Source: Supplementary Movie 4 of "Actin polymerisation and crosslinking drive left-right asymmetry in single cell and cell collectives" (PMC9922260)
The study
The authors confine single human foreskin fibroblasts (HFF) to circular fibronectin-coated islands (1,800 µm² area), film or stain the actin cytoskeleton, and test how proteins and drugs that act on actin affect how its fibres are arranged and move. In these cells they distinguish radial fibres, which start at focal adhesions at the cell edge, from transverse fibres, which run across them.

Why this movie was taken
It is a live drug-addition test. One cell on a circular pattern carries LifeAct, a fluorescent label for actin (shown in yellow). During filming, 20 nM latrunculin A, a drug that sequesters actin monomers and depolymerises actin filaments, is added; the label "+LatA" marks its presence. Single panel, viewed by fluorescence microscopy (spinning disc confocal according to the general methods). Frames are 2 min apart, for about 2 h (printed clock 0 to 124 min). Scale bar 10 µm.

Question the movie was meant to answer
What do the arrangement and movement of the actin fibres look like before and after a low dose of latrunculin A is added, and if anything changes, how soon?

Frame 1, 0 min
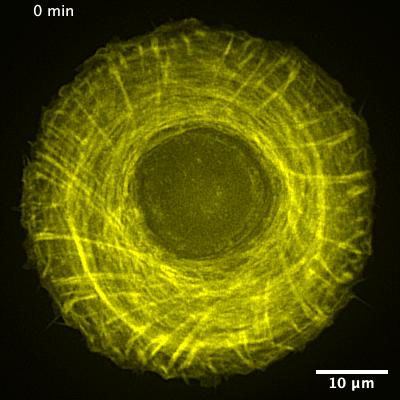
This fibroblast, held to a disc of fibronectin, has no corner or front to orient it, so any order in its actin comes from the cytoskeleton itself. In cells like this, radial fibres grow inward from focal adhesions by actin polymerisation, partly formin-driven. Transverse fibres carry myosin II, contract, and move toward the centre, pulling on the radial fibres they are linked to. Other work shows that the radial fibres can later tilt together, usually counterclockwise, turning a symmetric pattern into a chiral swirl (PMC6432717). Low-dose latrunculin A lowers the supply of polymerisable monomer, so it should test how far this organisation depends on filament growth without destroying the network outright.

No drug label is present yet, so this is the untreated state. LifeAct shows both systems assembled: radial fibres rooted around most of the margin, and concentric transverse bundles packed around an actin-poor centre. The nucleus is unlabelled, so that centre need not be its outline. Fine spikes and small ruffles at the edge suggest active peripheral assembly. The cell is already chiral: halfway in, radial fibres in every sector lean so that their inner ends sit counterclockwise of their roots, by roughly 15–35°. One frame cannot show whether the lean is growing.

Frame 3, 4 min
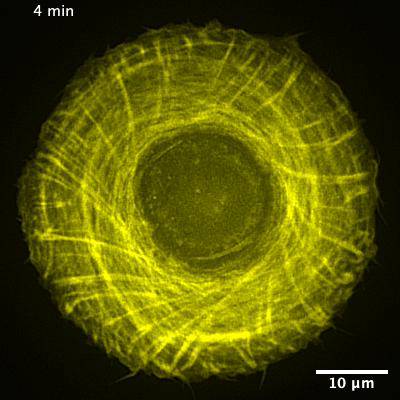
The untreated cell is carrying its transverse fibres centripetally while its radial fibres stay rooted at the margin, so the system is in active turnover before any drug label appears. The strong transverse bundle in the lower-left sector has moved about 2 µm inward at mid-length over 4 min, roughly 0.5 µm/min. Its lower end barely moved, so the bundle has straightened and become more diffuse. It crosses radial fibres whose outer ends hardly shift. Myosin II contraction of an arc linked to anchored fibres would explain this, although myosin is not labelled here.

Replacement arcs are probably forming at the periphery: short transverse bundles become clearer just inside the left and upper margins, and one near the lower margin strengthens. At the inner end of the flow, a few filaments now lie over the rim of the actin-poor centre. The counterclockwise lean persists in nearly all sectors while the fibres themselves move sideways by only about 0.1 µm, so the chiral pattern is almost steady while actin flows through it.

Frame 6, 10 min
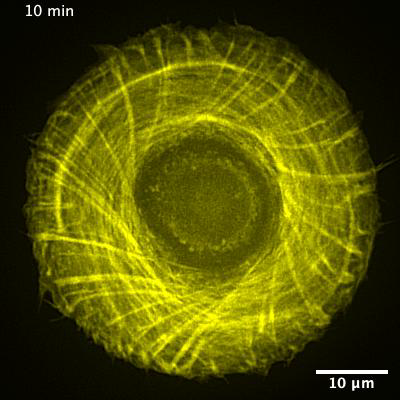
The untreated cell is gathering peripheral transverse actin into a long arc and drawing it inward. Short segments along the left and upper margins become one bright bundle that spans much of the upper-left half of the cell and moves in about 2–3 µm over 6 min (roughly 0.3–0.5 µm/min). Bundle fusion and myosin II contraction probably drive this. A new arc sharpens near the right margin, while the strong lower arc moves inward and spreads out, so assembly, transport and dispersal run concurrently. At the inner end, actin tightens into a sharper band above the actin-poor centre, and the few filaments over its rim largely fade.

Radial fibres keep their outer anchorage as arcs pass across them, and their inner ends keep the shared counterclockwise lean, now near 25° halfway in. Their angles change only by a few degrees, in the counterclockwise direction, so the swirl is at most deepening slowly.

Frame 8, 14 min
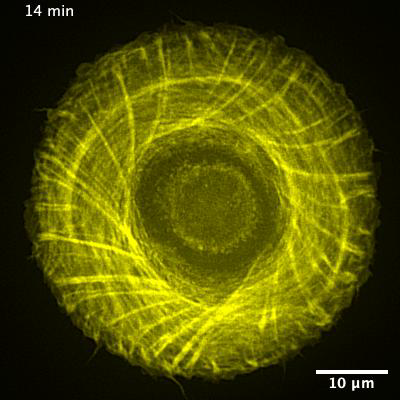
The untreated cell keeps its contractile flow going, and a single arc can now be followed through most of a cycle. The long upper-left arc moves inward another 1.5–2 µm in 4 min, still about 0.4–0.5 µm/min, and grows broader and fainter, especially at its upper-left shoulder. Its filaments are probably spreading or disassembling as they travel. The right-hand arc moves in more slowly and extends along that margin, so arcs around the cell are not synchronised.

At the inner end of the flow, radial fibres join the perinuclear actin band more visibly: in the upper sector, inner ends bend and merge nearly tangentially with it. Such links would let inward and circumferential tension pass between the two systems. The actin-poor zone extends toward the lower side while the faint punctate ring inside it shrinks, which may be dorsal actin remodelling or a change in focal height.

The counterclockwise lean deepens only slightly, to nearly 30° halfway in. In other work such a tilt turns centripetal flow into a swirl (PMC6432717), so a nearly steady lean with arcs flowing through it fits a running swirl, although sideways arc motion is not resolved here.

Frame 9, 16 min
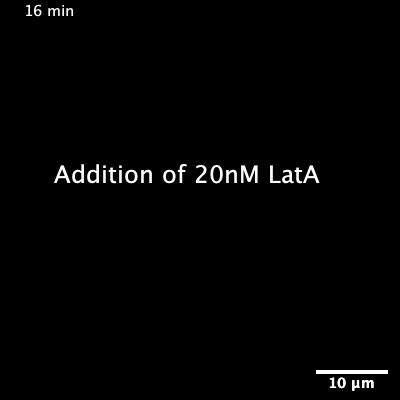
The cell is not shown at this time point: a title card marking the addition of 20 nM latrunculin A replaces the image. The loss of LifeAct signal is therefore not actin depolymerisation, and nothing about the drug response can be read yet.

The card sets a nominal time zero at about 16 min. The baseline is bright transverse arcs moving inward at roughly 0.4–0.5 µm/min, anchored radial fibres and a counterclockwise lean that deepens only slowly. From other work, latrunculin A binds actin monomers with an affinity of about 0.2 µM, and cells hold far more actin than 20 nM, so this dose should trim filament growth rather than dismantle the network. It enters cells within minutes, so a later change would probably reflect gradual rebuilding of fibres. Low doses induce clockwise swirling in keratinocytes (PMC6432717) and switch myoblast groups from counterclockwise to clockwise alignment (PMC10942803). The useful tests are therefore whether radial fibres thin or shorten, arc flow slows, or the lean weakens and changes direction.

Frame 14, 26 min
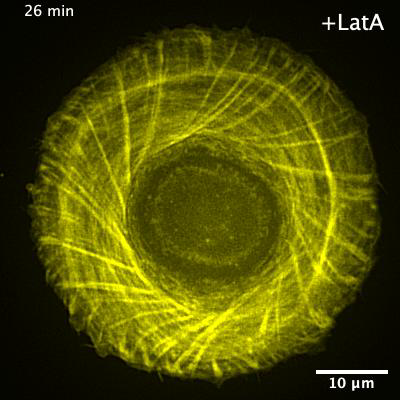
Ten minutes into latrunculin A, the cell still holds both fibre systems together, as expected if 20 nM trims actin growth without dismantling filaments. Radial fibres remain long and rooted at the margin, spikes and ruffles still decorate the edge, and one continuous arc runs from the upper left across the top and down the right side. That arc could be the earlier right-hand arc extended or fused with its neighbours, but the title-card gap prevents tracing it or measuring its speed.

The lean is still counterclockwise and has deepened from nearly 30° to about 35° halfway in, with inner fibre stretches moving roughly 0.7 µm counterclockwise since 14 min. At the left and lower sides inner ends merge almost tangentially with the perinuclear band. The swirl therefore advanced across the gap. Continuation of the slow pre-drug trend is as plausible as a drug effect, since filament growth and contraction evidently persist or their products are long-lived. There is no loss or reversal of the lean yet.

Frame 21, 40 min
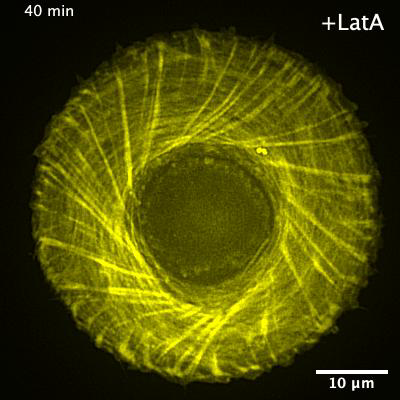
The cell keeps actomyosin flow running through the first 24 min of low-dose latrunculin A, but as its old arc is consumed no equally strong one replaces it. The right-hand arc travels inward from 26 to 36 min at roughly 0.5 µm/min, close to the brighter baseline arcs, broadens, then fades into the perinuclear actin. Contraction and disassembly evidently persist; arc formation may be the weaker step, although a lull between unsynchronised arcs could look the same.

Radial fibres do not thin or shorten. In the right and lower-right sectors, short outer segments become long, straight bundles reaching the perinuclear band. Slow elongation, or bundling of existing filaments, could explain this.

The swirl has stopped deepening: the counterclockwise lean peaks at 26–32 min and eases by about 5°. Between 36 and 40 min, inner fibre stretches in most sectors shift 0.1–0.5 µm clockwise, a small change that may be the first sign of unwinding. The actin-poor centre, still widening until about 34 min, now narrows by 1–1.5 µm as circumferential actin gathers at its rim. Without an untreated time-matched cell, the drug's contribution remains uncertain.

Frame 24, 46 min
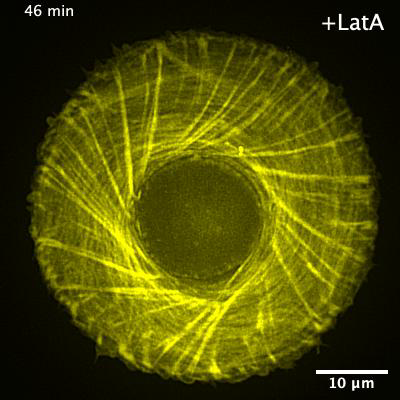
Thirty minutes into latrunculin A, the cell has begun to unwind its counterclockwise swirl while still pulling actin inward. Radial fibres pivot clockwise around anchored outer ends: inner stretches shift about 0.5–1 µm over 6 min, first in the right half and by 44–48 min on the left as well. The lean halfway in falls from about 30° to roughly 25°. Movement in opposite directions on opposite sides rules out simple drift, so the balance of torque on the fibres is probably changing, although loss of tension could also let them turn.

A pair of actin-rich puncta beside the perinuclear band travels about 2.5 µm counterclockwise, against the fibres. Cargo or small actin bodies carried along the band could do this; they do not report the turning of the array.

Inner ends still curve smoothly into the band. The actin-poor centre narrows by another 2 µm, consistent with contractile tightening of the rim, though focal height could contribute. Faint transverse arcs appear near the right and upper-left margins, so arc assembly is not blocked. Radial fibres neither thin nor lose anchorage.

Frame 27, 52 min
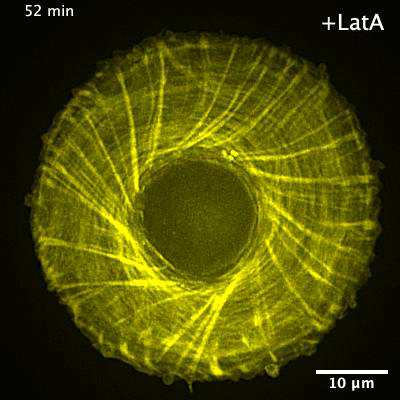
Thirty-six minutes into latrunculin A, the cell's radial fibres turn clockwise together in every sector, steadily unwinding the counterclockwise swirl. Around fixed peripheral anchors, inner stretches move at about 0.15 µm/min, and the mean lean halfway in drops to just under 20°. The right side leads, with fibres there leaning less than 10°, while the left still leans about 30°. In the upper-right sector fibres bow, because their shafts have swung while their tips still enter the band in the counterclockwise sense.

The cell still contracts its inner actin band and builds transverse arcs. The actin-poor centre narrows by another 1 µm, mainly because its left and upper rims move in. A new arc forms just inside the lower-right margin, so this dose has not shut down arc assembly. In the right sector, the smooth curve that joined inner ends breaks up, so those links are probably remodelled rather than stable.

The actin-rich puncta become a larger cluster with little net progress. More rounded, bleb-like protrusions appear at the margin. Local cortical weakening by the drug could produce them, but so could curling ruffles.

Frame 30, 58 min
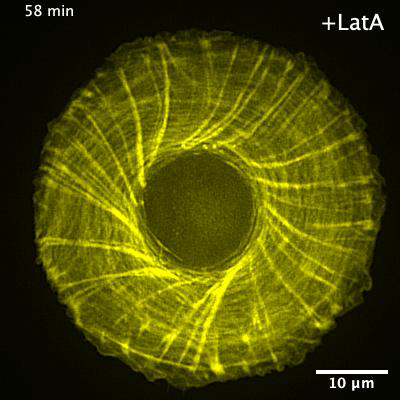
Forty-two minutes into latrunculin A, the cell keeps unwinding its swirl, and the fibres now bend visibly because shafts turn while tips lag. In the right, left and upper-left sectors, middle stretches move about 1 µm clockwise around anchored outer ends, while inner ends still enter the perinuclear band with the counterclockwise lean; upper-left tips shift only about half as far as their shafts. Outer stretches are already close to radial on average, and the mean lean halfway in is near 10–13°. Opposite shifts on opposite sides cannot be simple cell drift. A torque of changed sense along the fibres would explain this, but tension loss or pulling by attached arcs could also bend them.

The puncta disperse into a string and travel about 3 µm counterclockwise along the rim, so the inner zone and mid-fibres do not move as one body. The actin-poor centre shifts toward the upper side and narrows only slightly.

A new arc links fibre ends along the lower-left margin, and a thin sheet spreads beyond it, so protrusion and arc assembly persist. Rounded protrusions give way to sheet-like ruffles here, which makes sustained cortical blebbing less likely.

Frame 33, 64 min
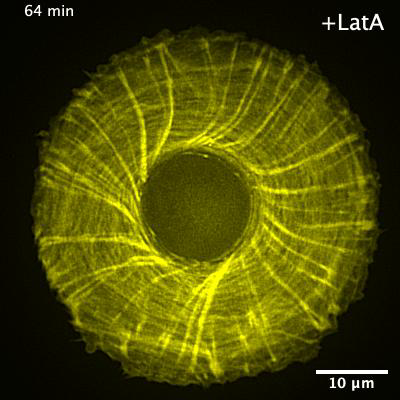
The cell's radial fibres continue their shared clockwise turn 48 min after latrunculin A, and their shafts are now close to radial. Over 6 min, middle and inner stretches shift about 1 µm clockwise in the right, upper-left, left and lower sectors; the thick lower bundle takes part too. The mean lean halfway in is only about 4° counterclockwise, and right-hand fibres are nearly radial, but inner stretches still lean about 15°. Turning is shared around the cell, so passive cell drift or local slackening is an unlikely cause.

Fibres remain long, and the lower-left arc still travels about 2–2.5 µm inward (roughly 0.4 µm/min) as it broadens, so anchorage and contraction persist. The drug may have altered the torque from filaments growing in a helical twist at adhesions, though spontaneous reversal is not excluded. Upper-left tips now move about as fast as their shafts, so whatever held them at the perinuclear band is starting to yield. The puncta no longer advance counterclockwise.

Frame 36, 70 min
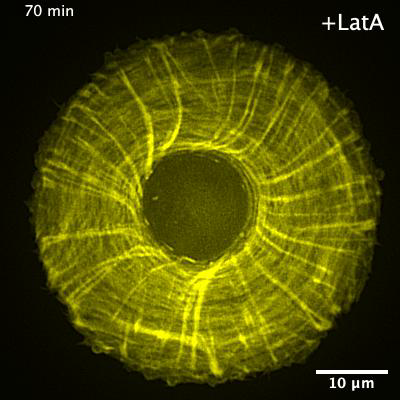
The cell carries its fibre shafts through the radial direction 54 min after latrunculin A, turning at an unchanged rate of up to about 0.2 µm/min near the inner ends. Radial fibres swing clockwise around fixed outer ends by roughly 0.5–1.5 µm over 6 min in every major sector, including the thick lower bundle. The mean lean halfway in crosses zero at about 68 min, and outer stretches already lean slightly clockwise around most of the disc; upper-left fibres lag.

Most inner tips still hook counterclockwise, and the lower bundle bends sharply where it joins the perinuclear band. Rotating middles and lagging tips suggest that torque acts along the fibres while crosslinks hold their ends, rather than the central band driving the turn. The original curvature contributes too, since inner stretches leaned most and have farther to go.

Actomyosin assembly persists: actin patches between lower-left fibres consolidate into one bright arc that moves about 1 µm inward, and another arc sharpens at the right margin. The unwinding is therefore unlikely to be collapse from lost contractility; altered filament growth at adhesions remains plausible but untested here.

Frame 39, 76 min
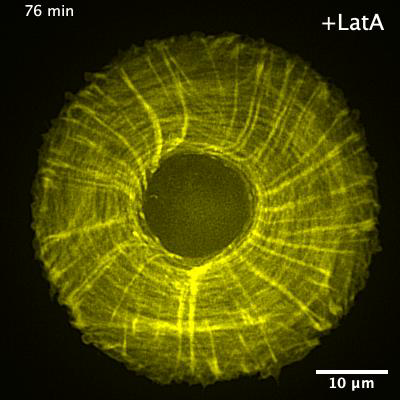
The swirl is now crossing into reversal 60 min after latrunculin A. Radial fibres keep turning clockwise around anchored outer ends, and in nearly every sector their straight stretches have passed the radial direction into a clockwise lean of about 10° on average. Upper-left and lower-left fibres still curve counterclockwise near the centre, so the change is not synchronous.

The inner tips that lagged are catching up. The junction of the thick lower bundle slides clockwise along the perinuclear band, by roughly 1–2 µm, leaving the bundle nearly straight and radial, and hooked upper tips shift similarly. Their crosslinks probably slip or remodel under torque from the fibres, rather than holding firm.

The lower-left arc lengthens across the lower bundle, apparently joining actin patches beyond it, and moves inward about 1.5 µm (roughly 0.25 µm/min). Continued contraction and anchorage argue against slack. Altered filament growth remains a plausible cause, but spontaneous reversal is not excluded.

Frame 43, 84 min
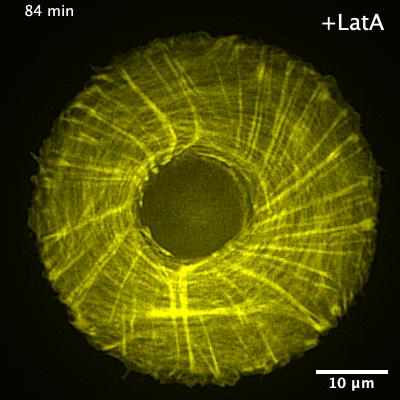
The swirl's reversal becomes nearly cell-wide 68 min after latrunculin A. Radial fibres swing clockwise around anchored outer ends by another 0.5–1 µm at their middle stretches and 1–2 µm farther in, and the mean lean halfway in reaches about 16° clockwise. The lagging upper-left fibres now pass the radial direction, with only short tips still hooking counterclockwise, and the curved lower-left fibres straighten. On the right, inner ends sweep toward the perinuclear band in the clockwise sense, building the mirror-image pattern. The lower bundle's junction slides about 1.5 µm along the band, tilting the bundle clockwise, which supports remodelling crosslinks.

The transverse arc across that bundle contracts: its bright core shortens from roughly 19 to 14 µm, becomes compact, and moves inward about 2.2 µm (near 0.3 µm/min). Myosin shortening with weakened end links would explain this; actin loss at its fading ends may contribute.

Because rotation passes through the radial state and continues, the drug has not simply abolished chirality. Torque of the opposite sense now dominates, perhaps through altered filament growth or crosslinking, though this movie has no untreated control.

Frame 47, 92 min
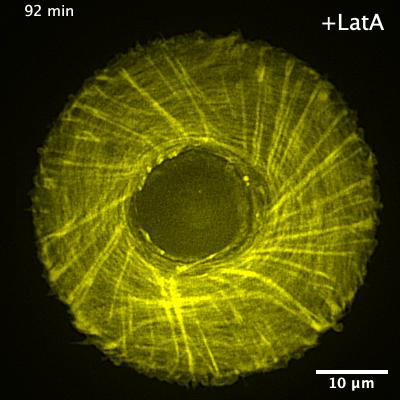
The cell completes its handedness reversal by 92 min, 76 min after latrunculin A: the clockwise lean now runs around the whole disc. The upper and upper-left fibres gradually lose their counterclockwise hooks as inner tips swing clockwise by about 1.5–2 µm. Fibres on all sides now tilt past radial, by about 20° on average halfway in, with outer ends still anchored. Inner links are evidently remodelled last, after torque has turned the fibre shafts. Turning is already slowing, to less than half its rate at crossover.

The thick lower bundle's inner end moves another 1–1.5 µm clockwise and separates from a bright perinuclear strand that stays nearly still, more direct evidence of a connection giving way. A lower-right fibre bends tangentially into the band, strengthening the mirror-image swirl.

The lower arc keeps moving inward (near 0.2 µm/min) but dims, lengthens and spreads, so dispersal now outweighs contraction. The actin-poor centre widens by about 1.5 µm, ending its earlier narrowing. Relaxing circumferential tension or pulling by radial fibres could explain this, as could focal height.

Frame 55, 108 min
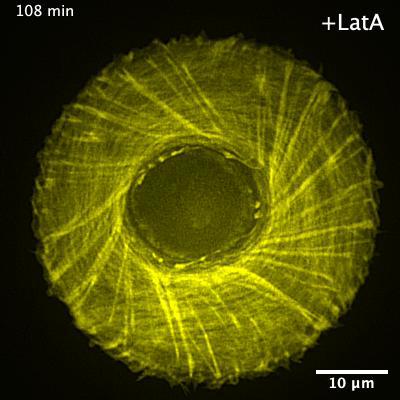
The cell deepens its reversed swirl only a little further by 92 min after latrunculin A, as turning and inward flow both run down. Upper radial fibres increase their clockwise lean from roughly 20° to 25–27° around anchored outer ends, with inner stretches advancing about 1 µm in 16 min, while the average around the disc gains only a few degrees. Left and right fibres increasingly curve into the perinuclear band in the clockwise sense, and the lower bundle's inner end moves about 1 µm that way. Sideways motion is nearly gone by 100–108 min, perhaps because crosslinks and tangential geometry resist further turning.

The lower arc travels inward at about 0.2 µm/min and blends into the band by about 100–106 min. No comparably strong peripheral arc replaces it, though fine transverse filaments persist. Across the cell, typical inward motion is only about 0.1 µm/min, compared with about 0.3 before the drug, so transport as well as arc assembly has weakened.

The actin-poor centre widens by 1–2 µm, mostly early, as actin clears from its right rim. One punctum there moves clockwise while its neighbour stays put and lower-left puncta do not follow, so the rim is not rotating as one body.

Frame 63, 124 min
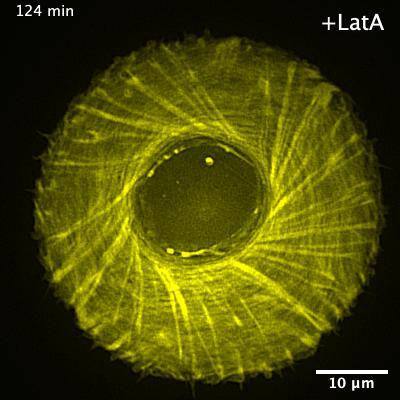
The cell holds its reversed swirl without winding it tighter overall, 108 min after latrunculin A. Upper and upper-left fibres lean a little more clockwise, to about 30°, but lower-left fibres fall back from about 25–30° to 20–24°, so the average lean stays near 21–23°. Inner ends move by roughly 1 µm or less, in opposite senses above and below, which looks like a small shift of the central network rather than continued turning. The reversed pattern is therefore close to steady, consistent with tangential geometry and crosslinks balancing the torque.

Radial fibres are still long and prominent, while only fine transverse filaments and small patches replace the strong arcs. Some of these still creep inward, but over most of the disc inward motion is 0.1–0.15 µm/min or less. The actin-poor centre narrows slightly, by less than 1 µm, as its lower rim rises. A punctum appears over the centre near the end, possibly dorsal actin or a vesicle.

The cell has switched handedness without losing its network: unwinding started about 20–30 min after the drug was announced, shafts passed radial at about 52 min, and reversal was complete by 76 min. Drug-altered torque is plausible, but one cell without an untreated control cannot establish cause.

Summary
A fibroblast on a disc has no imposed front, so its own actin sets the pattern. Radial fibres stay anchored at the margin while transverse arcs carry actin inward, probably pulled by myosin II, and a torque along the fibres can tilt the whole array.

Before the drug (0–14 min), bright arcs moved inward at about 0.4–0.5 µm/min and radial fibres already leaned counterclockwise, by about 21° halfway in, deepening slowly to nearly 30°. Latrunculin A was announced on a card covering 16–24 min. The lean peaked near 35° at 26–32 min, then eased. Clockwise turning appeared at 36–40 min, was shared by all sectors by 42–48 min (right side first), and ran almost steadily until about 72 min, up to 0.2 µm/min near the inner ends. Shafts were radial on average at about 68 min, leaned clockwise in nearly all sectors by 76–84 min, and the last inner hooks were gone by 92 min. The clockwise lean levelled off near 21–23° from 92 min on.

The network was never dismantled, but typical inward motion across it fell from about 0.3 µm/min before the drug to about 0.2 at 72–80 min and 0.1 by 92–108 min. The last strong arc merged into the perinuclear band by about 100–106 min.

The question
Before the drug, radial fibres lean counterclockwise and arcs flow inward. After it, fibres persist but the swirl reverses to clockwise. Counting from the card's first frame, unwinding starts at about 20–30 min, shafts are radial at about 52 min, and reversal is complete at 68–76 min (compare 26, 40, 52, 68, 84 and 124 min).

This movie alone cannot show that the drug was the cause: it has one cell, no untreated control and a 14-min baseline. The study's other movies support it. An untreated cell stays counterclockwise for 14 h (Supplementary Movie 1), and without nuclei an untreated cell swirls counterclockwise and a drug-treated one clockwise (Supplementary Movie 6). A cell going through washout switches from clockwise to counterclockwise (Supplementary Movie 5), although its lean was already shrinking before the washout card. In other work low-dose latrunculin A also gives clockwise swirling in keratinocytes (PMC6432717) and reverses myoblast alignment (PMC10942803).

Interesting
1. Outer stretches became radial by about 56–60 min, middles at 68 and inner parts at 71, while upper-left tips stayed hooked longer and the lower bundle separated from a nearly stationary perinuclear strand (84–92 min). Torque may arise along fibres or at adhesions, with crosslinks that yield later. The order is partly geometric, because inner parts started with the steepest lean. Low to moderate confidence. Test: image labelled α-actinin with LifeAct, and cut inner ends by laser.

2. The actin-poor centre followed the lean: about 20–22 µm across while fibres leaned strongly counterclockwise, narrowing from about 36 min as unwinding began, smallest (15 µm) at 78–82 min shortly after the radial state, then 17–18 µm when fibres leaned clockwise. Anchored fibres of similar length reach farther inward when radial, though contraction or focal height could also explain it. Low to moderate confidence. Test: z-stacks with nuclear and myosin labels.

3. Inward flow and strong arcs declined as the reversed swirl settled, while radial fibres stayed prominent, and turning ran down with them. Arc assembly and flow may be more sensitive to monomer supply, or the new tilt may hinder them. Low to moderate confidence. Test: measure arcs and flow in matched untreated cells, across doses and after washout.

